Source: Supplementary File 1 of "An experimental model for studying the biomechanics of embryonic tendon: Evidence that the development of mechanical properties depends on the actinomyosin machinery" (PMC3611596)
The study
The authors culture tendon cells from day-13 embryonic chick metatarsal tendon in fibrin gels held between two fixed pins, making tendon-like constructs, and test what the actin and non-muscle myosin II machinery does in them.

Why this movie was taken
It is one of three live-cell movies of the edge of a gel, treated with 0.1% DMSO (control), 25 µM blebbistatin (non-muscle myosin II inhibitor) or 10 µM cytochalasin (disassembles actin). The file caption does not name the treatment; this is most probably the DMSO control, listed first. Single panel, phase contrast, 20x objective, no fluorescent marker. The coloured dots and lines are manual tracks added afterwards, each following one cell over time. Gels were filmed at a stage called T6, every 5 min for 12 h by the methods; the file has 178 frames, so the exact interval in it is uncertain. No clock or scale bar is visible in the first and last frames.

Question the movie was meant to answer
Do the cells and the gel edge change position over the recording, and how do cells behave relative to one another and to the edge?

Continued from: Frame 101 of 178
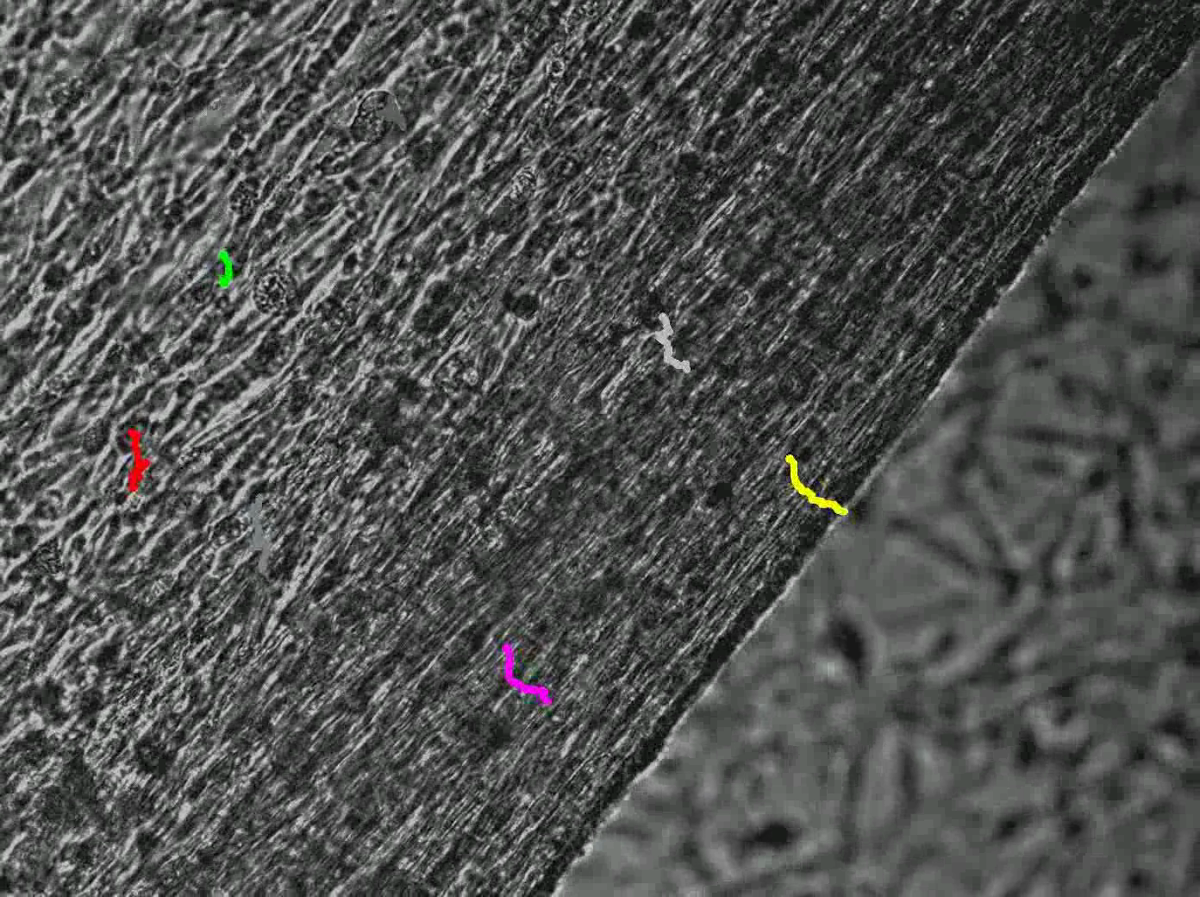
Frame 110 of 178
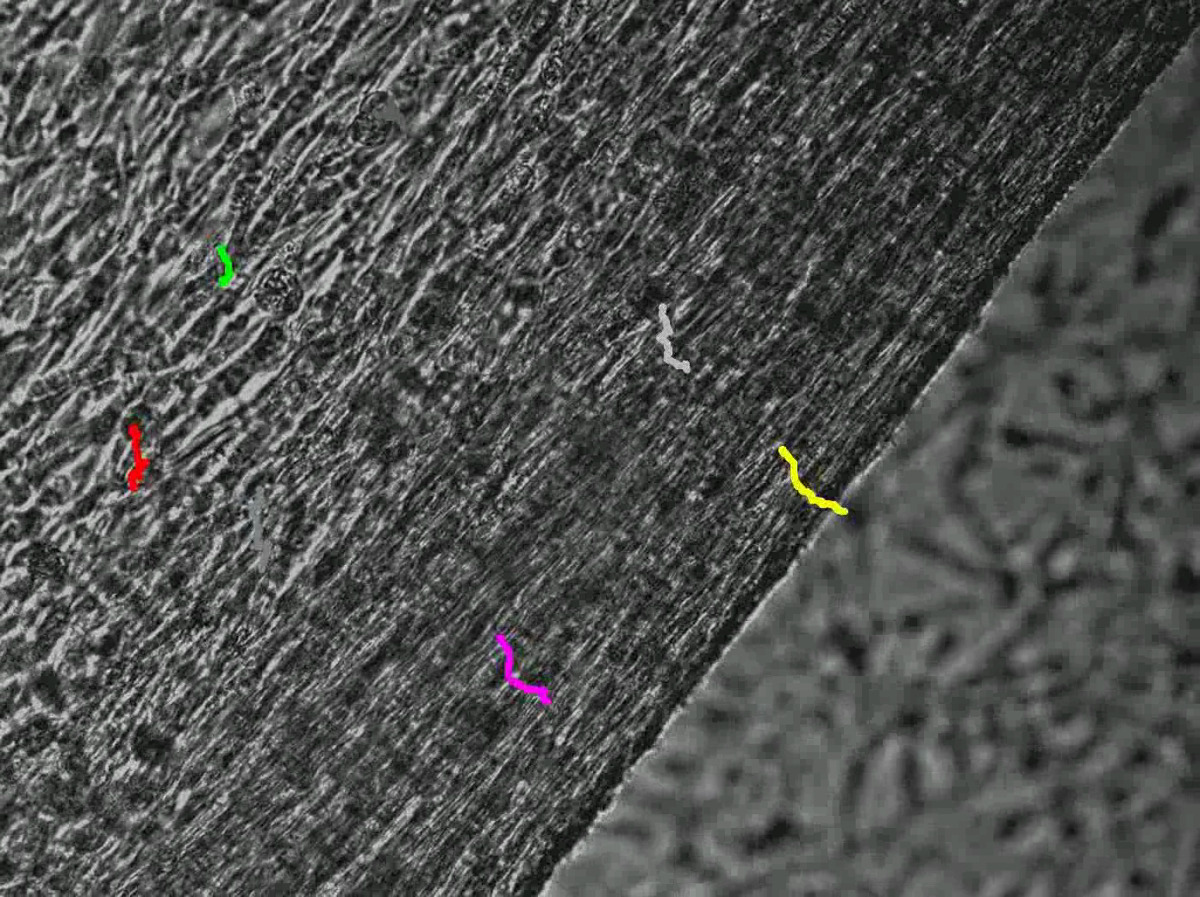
The construct is still narrowing, and its border moves as a connected unit, somewhat more inward than along the fibres. The tissue beside the two marked border cells moves smoothly with the margin; the deeper border cell keeps to its pace, and the outermost mark moves a little further.

Inward movement falls steadily with depth. Intermediate tissue moves nearly as far as the border, the tissue around the marked cells farther in about half as far, and the deepest tissue, with its large granular cells, hardly moves. This is the gradient expected of compaction: actomyosin pull in many layers adds up toward the free margin, probably transmitted through matrix and cell contacts. Lengthwise sliding is different, being greatest in the intermediate layers and slightly less at the border. The nearly stationary deep tissue, and dark bodies on the dish that hold position while other cells there rearrange, argue against drift. In the interior, slender processes beside a marked cell look longer and brighter, which could be cells stretching along the matrix or a change of focus.

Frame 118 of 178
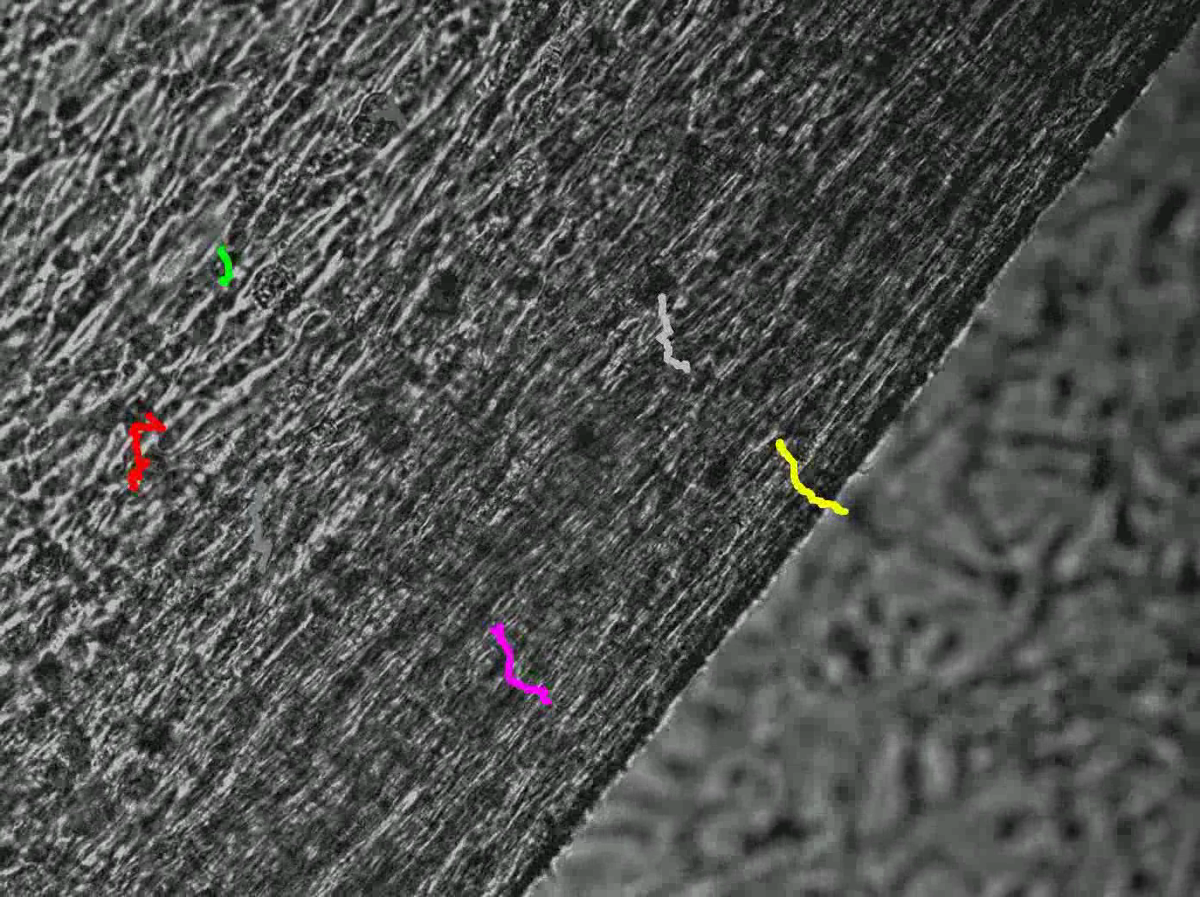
The construct keeps narrowing slowly, but its main movement is now lengthwise. The intermediate and inner tissue slides toward the upper pin about twice as far as it moves inward, the border slides less, and even the deepest tissue, which had scarcely moved, starts to shift the same way. The margin draws back at a similar pace to before, and the marked border cells follow oblique paths. Actomyosin pull that is stronger toward one end, with matrix yielding there, would move the tissue like this while the pins hold its overall length.

One marked interior cell, a rounded one, seems to break from this pattern: its track jumps abruptly toward the margin, against the direction of compaction, then partly doubles back. Nearby processes and matrix make no matching jump, so the matrix did not carry it. A cell letting go at one end and recoiling is possible, but so abrupt a step is more probably a marking error or a switch to a neighbour, and I would not count it as migration. The marks on the other interior cells barely move although the tissue around them does, another sign that marks lag behind the cells.

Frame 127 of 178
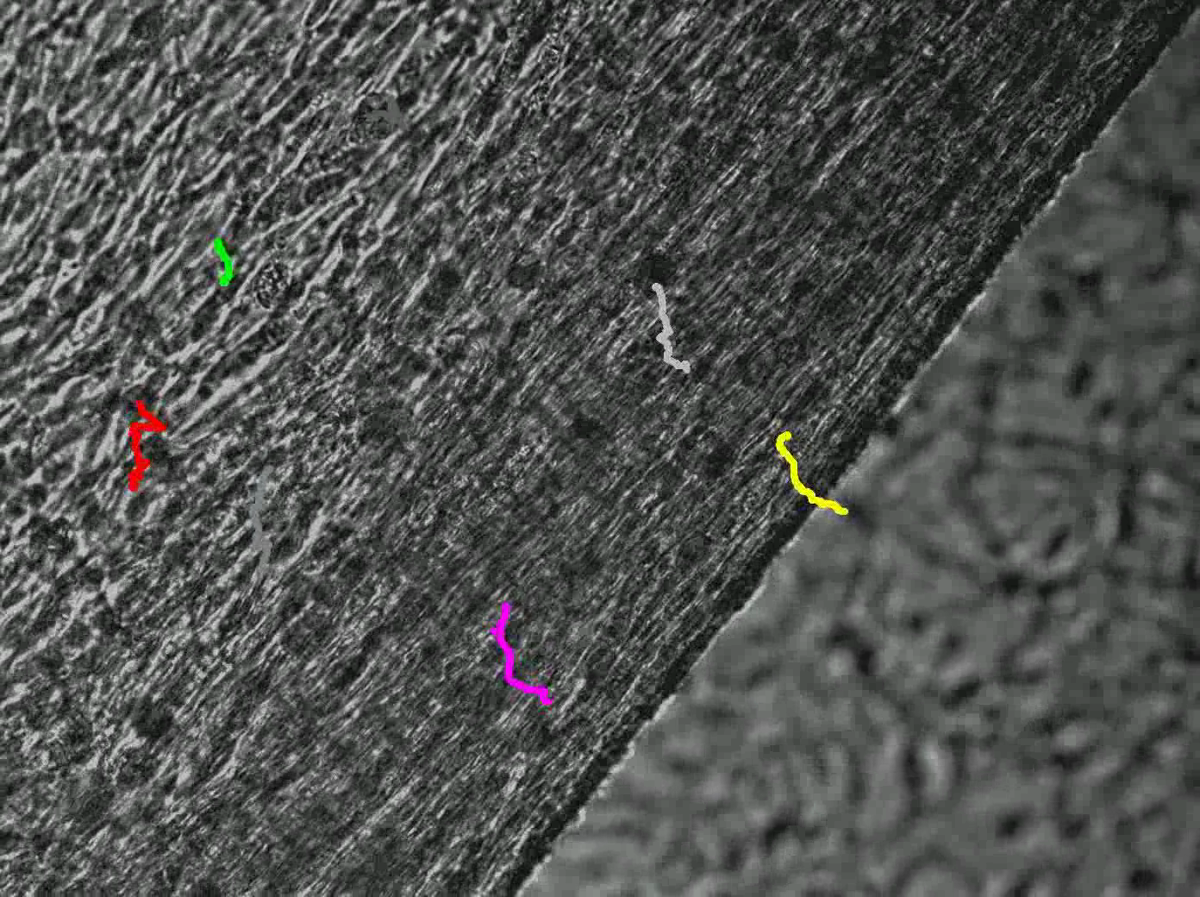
The construct is still narrowing, at about its usual pace, while most of its tissue shifts further along the fibres than across them. This lengthwise slide is similar from the border to the inner layers and smaller in the deepest tissue, so it belongs to the whole tissue and not to its edge. The deeper border cell moves toward the upper pin early and then almost stops; the marked cell nearest the margin holds until late and then turns the same way by a shorter step. The unmarked tissue around both moves evenly, so this stagger says little about crawling and more about marking. A dark body on the dish stays in place. Unequal actomyosin pull along the length is the likeliest cause.

The rounded interior cell whose track had jumped toward the margin steps back inward, bringing it near its earlier course while the surrounding tissue moves only slightly inward; this strengthens the case for a marking error. A long, curved process beside another interior track becomes clearer, either extending along the matrix or coming into focus.

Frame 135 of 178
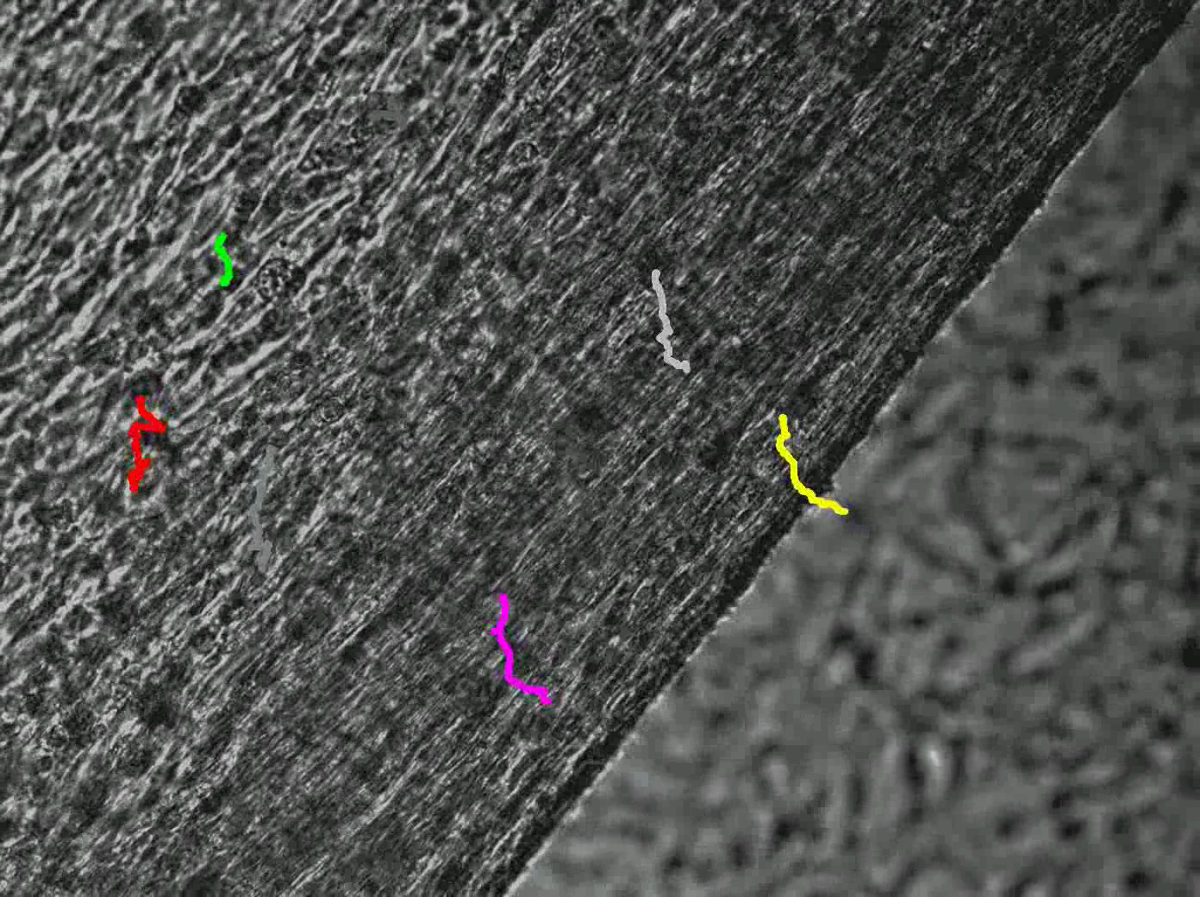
The construct continues to narrow slowly, and its cells again slide along the fibres as they move inward. The margin draws back while dark bodies on the dish stay put. Border tissue moves about equally inward and toward the upper pin; deeper layers slide more and compact less, until in the deepest tissue both movements become small. The intermediate tissue therefore shears slightly past the border, as expected if uneven actomyosin pull is carried through a matrix that yields more in some layers than others.

The marked cells move along the same headings but by unequal distances. The outermost one takes a large oblique step after its earlier pause, the deeper border cell keeps pace with its surroundings, and one marked interior cell goes a long way lengthwise. That interior track had fallen behind the tissue around it over the preceding intervals, so much of its run is catching up. Crawling guided by the aligned fibres could add to it, but the neighbouring unmarked tissue already supplies the direction and a large part of the distance.

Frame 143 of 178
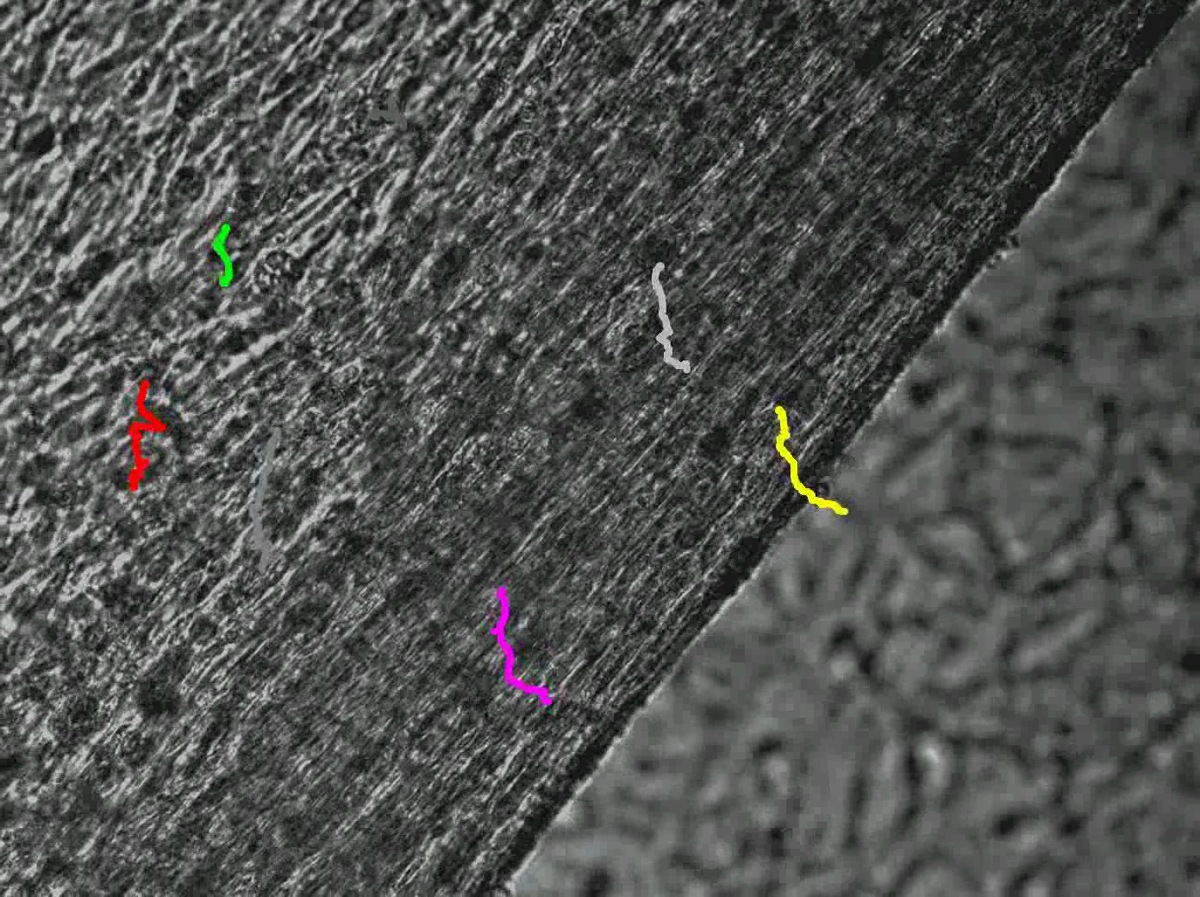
The construct is still compacting, though its border and interior move differently. The margin draws back at much the same pace while a bright body on the dish stays put. Border tissue, and the two marked cells in it, moves about equally inward and along the fibres, whereas the intermediate tissue creeps mainly along them, toward the same pin. Inward movement is almost even from the border to the inner tissue and small only in the deepest part, so most of the compression lies there.

The marked interior cells share the lengthwise heading and cover somewhat unequal ground, two of them exceeding the tissue around them. Last time I found that matrix movement supplied much of one cell's travel; a heading shared by marked cells, unmarked cells and matrix makes lengthwise pull on the common tissue the main cause again, although aligned fibres could guide crawlers the same way and the unequal distances leave a little room for it.

A tiny projection appears late on the upper margin. It may be a cell or a matrix strand, but the margin stays straight around it, so tension there probably persists.

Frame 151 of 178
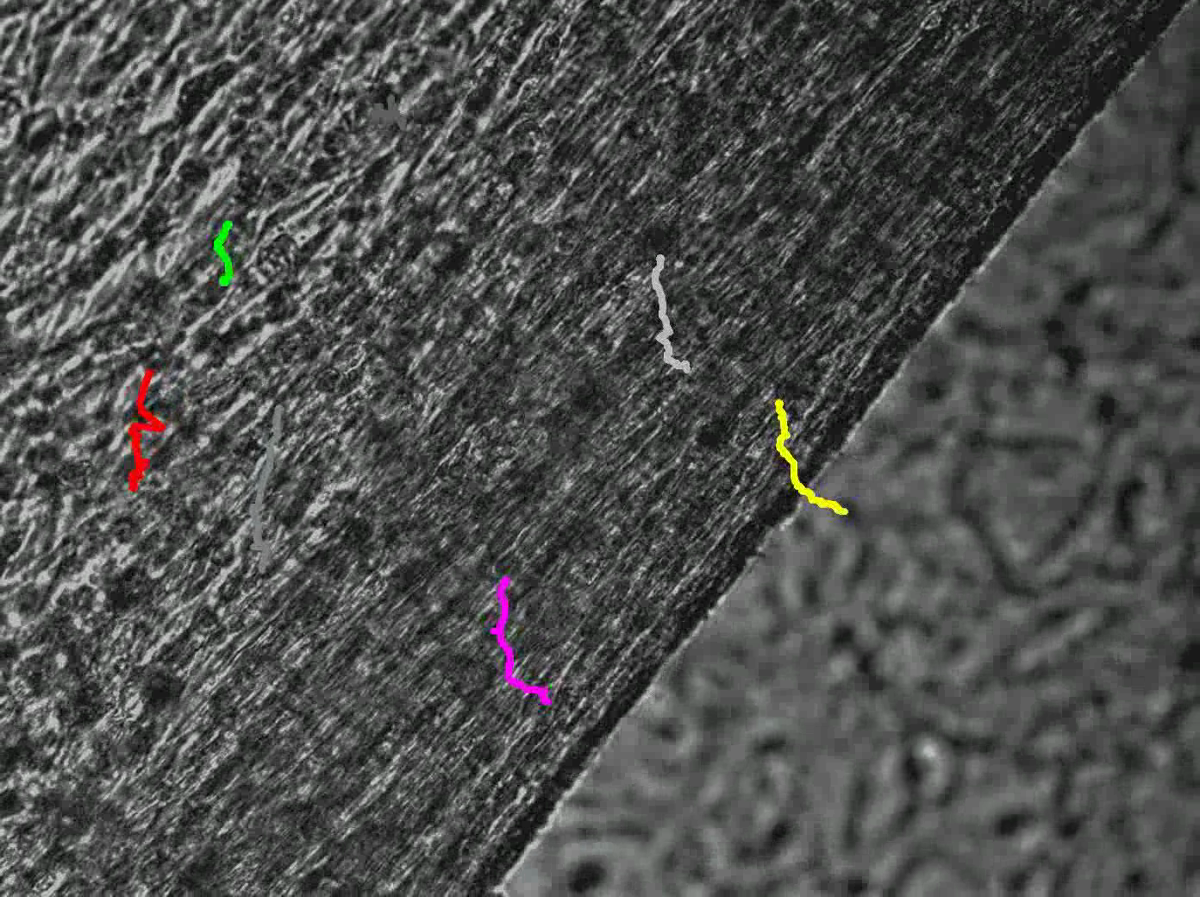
The construct is narrowing at nearly the pace of recent intervals, and much of its movement runs along the fibres. The margin draws back while a bright body on the dish stays put. Border tissue moves about equally inward and toward the upper pin. Inner layers slide lengthwise about twice as far as they move inward, and the deepest tissue, with its large granular cells, now slides as far as they do, having lagged for much of the film.

The marked rounded interior cell travels no further than the unmarked tissue and granular cell near it. Another marked interior cell outruns its surroundings here, but not consistently over the film, so I no longer see strong grounds for guided crawling. A passive ride on sliding matrix accounts for most of this travel. The spread of sliding into the deepest layer suggests that pull toward that end is being transmitted across the width, probably through matrix and cell contacts.

The tiny projection on the margin is no longer apparent, so it was probably a transient protrusion or loose strand, though a focus change could hide it. The margin remains straight, as expected under sustained tension.

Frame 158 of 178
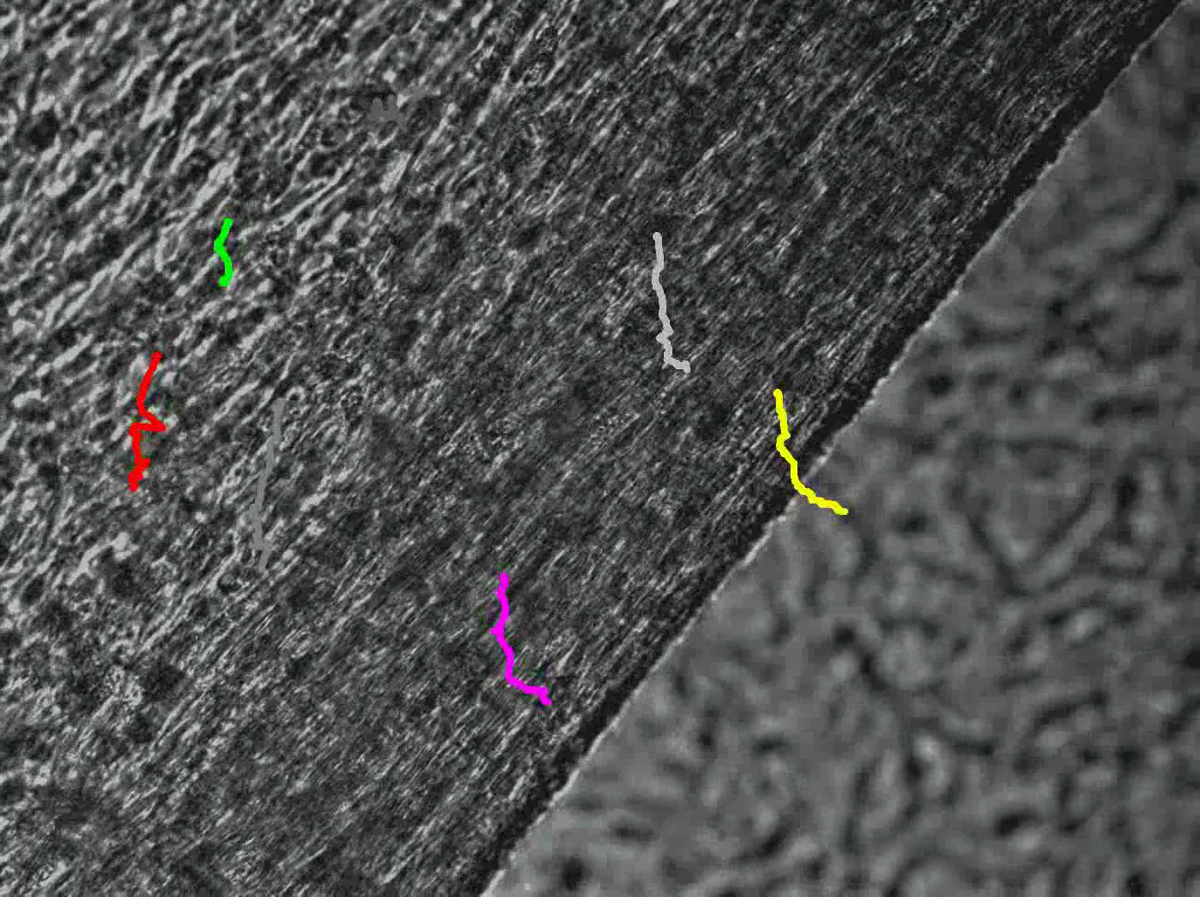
The construct narrows with most of its width moving together: border, intermediate and inner tissue all go inward by nearly equal amounts, and even the deepest tissue follows part of the way. The margin draws back while bodies on the dish stay put. As in one earlier interval, this is a phase in which deep matrix gives and the outer layers come along, while lengthwise sliding continues toward the upper pin.

The marked cells show this unevenly. The cell between border and interior moves far, and the deeper border cell barely moves, although the tissue around both moves at nearly the same rate, so I do not take their difference as patchy yielding. The rounded interior cell whose track once jumped outward travels lengthwise about twice as far as the tissue near it. That excess could be crawling along the fibres, but a rounded cell without an evident leading process is an unlikely fast crawler, and late, softer focus makes its position harder to mark.

A rounded granular cell beside the deepest marked cell loses contrast. Its outline can still be made out faintly and the surrounding detail also softens, so it more probably left the focal plane than broke up.

